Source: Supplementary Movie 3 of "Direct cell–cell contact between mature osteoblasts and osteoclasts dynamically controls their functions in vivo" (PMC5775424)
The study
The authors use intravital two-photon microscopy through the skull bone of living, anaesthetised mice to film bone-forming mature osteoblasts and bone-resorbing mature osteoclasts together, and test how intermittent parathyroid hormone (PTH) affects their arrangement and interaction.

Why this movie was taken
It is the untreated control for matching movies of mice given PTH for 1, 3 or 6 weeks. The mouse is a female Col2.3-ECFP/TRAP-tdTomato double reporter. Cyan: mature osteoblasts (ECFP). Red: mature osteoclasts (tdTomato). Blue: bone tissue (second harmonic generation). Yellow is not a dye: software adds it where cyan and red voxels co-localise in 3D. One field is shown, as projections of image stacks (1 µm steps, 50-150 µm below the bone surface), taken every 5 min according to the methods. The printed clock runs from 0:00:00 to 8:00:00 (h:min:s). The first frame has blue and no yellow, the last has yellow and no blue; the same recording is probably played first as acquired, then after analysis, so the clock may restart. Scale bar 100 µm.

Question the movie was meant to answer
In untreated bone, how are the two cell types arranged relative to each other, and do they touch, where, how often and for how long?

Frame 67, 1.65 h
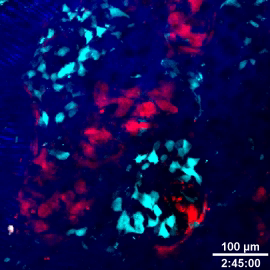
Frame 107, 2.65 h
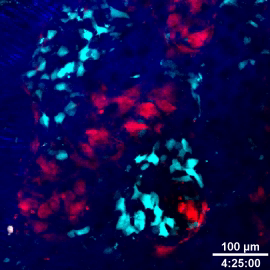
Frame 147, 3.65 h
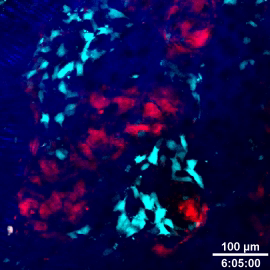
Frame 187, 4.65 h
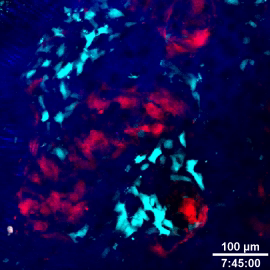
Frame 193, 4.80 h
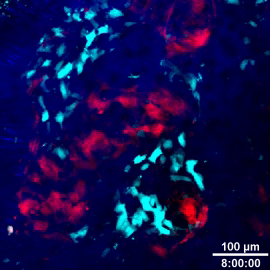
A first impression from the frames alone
The osteoblast that loses its osteoclast contact flattens into a rod afterwards. Frames: this ECFP-positive cell is a dim, rounded body under a brighter diagonal neighbour until about 2:15. As the osteoclast arm breaks up and their shared voxels shrink (replay 2:30 to 4:00), it narrows and lengthens. By about 4:10 it is a thin bar, it looks L-shaped with a neighbour around 5:20 to 6:25, and by 7:10 it is mostly a separate rod. The notes treat contact lifetime as set by osteoclast retraction against stationary osteoblasts, but here the former partner makes one of the clearest osteoblast shape changes in the field. Inference: release from the osteoclast, mechanically or by loss of a contact signal, may let the osteoblast respread. It could also be flattening because matrix or tension changed, or a tilt in depth.

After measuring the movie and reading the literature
One bone-forming cell becomes a rod
One dim bone-forming cell changes from a round patch to a thin rod while a bone-resorbing cell's arm withdraws from it, but the stretching starts before contact has ended, some untouched cells also change shape, and no link to contact loss was found.

What cannot be tested comes first. Only projected video is available, so a cell that flattens cannot be told from one that tilts or is joined by another, and cause cannot be tested at all.

Seen: one osteoblast at the upper edge of a marrow cavity in untreated skull bone goes from a dim rounded patch of about 18 x 20 µm to a bar of about 36 x 7 µm in eight hours. Drift is 0.2 px or less, both playings agree, and its displayed cyan total is similar at start and end.

The order is less clean than the title. The authors' own contact marking on this cell shrinks from the first frame and is zero at 4:00. The visible footprint shrinks first, partly because a bright neighbour covers it; from 3.0-3.6 h an extension grows leftwards, complete by about 4.5 h. Elongation follows the start of the decline but precedes the end of contact. The 'L' is the bar meeting a neighbour, and two brightness peaks leave room for a second cell.

Release as cause is not supported. Of four other osteoblasts traced by hand, two that never had contact marking also elongated, though less than the target (1.8- and 2.3-fold against 3.5-fold); a third elongated just as it gained a small contact, and a fourth had brief contact. In Movie 4, groups away from osteoclasts become spindle-shaped. Across four movies, 29 contact losses were followed by no more elongation than in untouched cells (adjusted log change 0.05, interval -0.07 to 0.17).

Several measurements go the other way. Contacted segments varied more in shape (at least 2-fold in 11 of 18 against 11 of 41). Large elongation followed 4 of 29 losses, 2 of them among the 6 in this movie, against 6% of control windows. The second untreated movie shows no elongation trend. The tracker is crude, most losses come from PTH-treated mice, and its window starts at loss, so it would miss a change that begins earlier, as this one does. A modest effect remains possible.

The best reading, by inference, is slow reshaping or an optical change in projection that coincided with a withdrawing osteoclast arm. The nearest opened paper, PMC5482063, shows contact repulsion of cultured osteoblasts within minutes; what is left as new is one in vivo example over hours. The source paper reports contact number, duration and osteoclast deformation; no osteoblast shape measurement was found in the text searched, Figs. 1 and 5, the supplementary legends or the review file. Supplementary Figs. 2 and 3 were read as legends only.

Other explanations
1. Release from the osteoclast lets the cell respread (first reader): about 10%. For: extension runs 3.0-4.5 h as yellow falls from 5 px to 0, after overlap began to fall; 2 of 6 losses in this movie were followed by over 1.5-fold elongation. Against: it starts before contact is gone; no pooled effect in 29 losses. The reader's refutation tests are only partly met: untouched cells elongate in the same hours, but less; elongation did NOT precede the decline of overlap; the 3D test cannot be run.
2. Contact repulsion: the left edge pulls in about 6 px during contact (0-2.75 h), then extends leftwards. About 7%. For: osteoclast contact causes local collapse and distal protrusion in culture (PMC5482063). Against: minutes there, hours here; 1 cell; part of the edge change is occlusion.
3. Tilt, depth change or a second cell in the projection as sole cause: about 25%. For: two-peaked bar, upper edge covered by the neighbour, other dim cells brighten or fade. Against: similar cyan total at start and end, no lateral drift, bone outline stable.
4. Display, bleaching or splice artefact: about 3%. First pass and replay agree and no jump occurs; the cyan fall (21.7 to about 17.4) is over within 1.5 h.

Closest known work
Nearest: PMC5482063 (opened in passages): osteoclast contact makes cultured osteoblasts retract locally and protrude distally via Sema4D/Plexin-B1. Same: osteoblast shape altered around osteoclast contact. Differs: culture, minutes, triggered by contact onset. Left as new: one in vivo example over hours, with cause untested.
PMC9664540 (opened in passages): cuboidal-to-flat osteoblasts in bone nodules, cuboidal ones highly motile. Differs: in vitro, days, no osteoclasts.
PMC7604953 (opened in passages): same reporter mice; calvarial osteoblasts 'underwent very few morphological changes' at a 60 min interval. Differs: short window, no contact-loss analysis; here slow change is visible over 8 h.
PMC8873258 (keyword search only, no match). PMC6759523, PMC7076033 (not opened; search openings only): osteoblast motility in bone formation.

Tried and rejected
Propagated watershed for the target: rejected, it traded area with the diagonal neighbour; replaced by column-wise edge tracing, which still leaks at some frames from 6 to 7.25 h (thickness 13-14 px). The same watershed type underlies checks, so merges occur (label 119, the largest 'never-contacted' change, is probably one). I did not check whether the target is among the 6 losses of this movie, and the test starts its 2 h window at contact loss, so it would miss elongation that begins before it, as here. Events are pooled over cells, not mice (one mouse per movie assumed), and most come from PTH-treated mice (23 of 29). Field-wide elongation as the whole cause: rejected for this movie (median AR 1.71 to 1.67), though the fraction over 2 rises from 0.07 to 0.30 between about 4 and 8 h. Replay frame timing was checked for main and Movies 4 and 5, assumed for Movie 6.

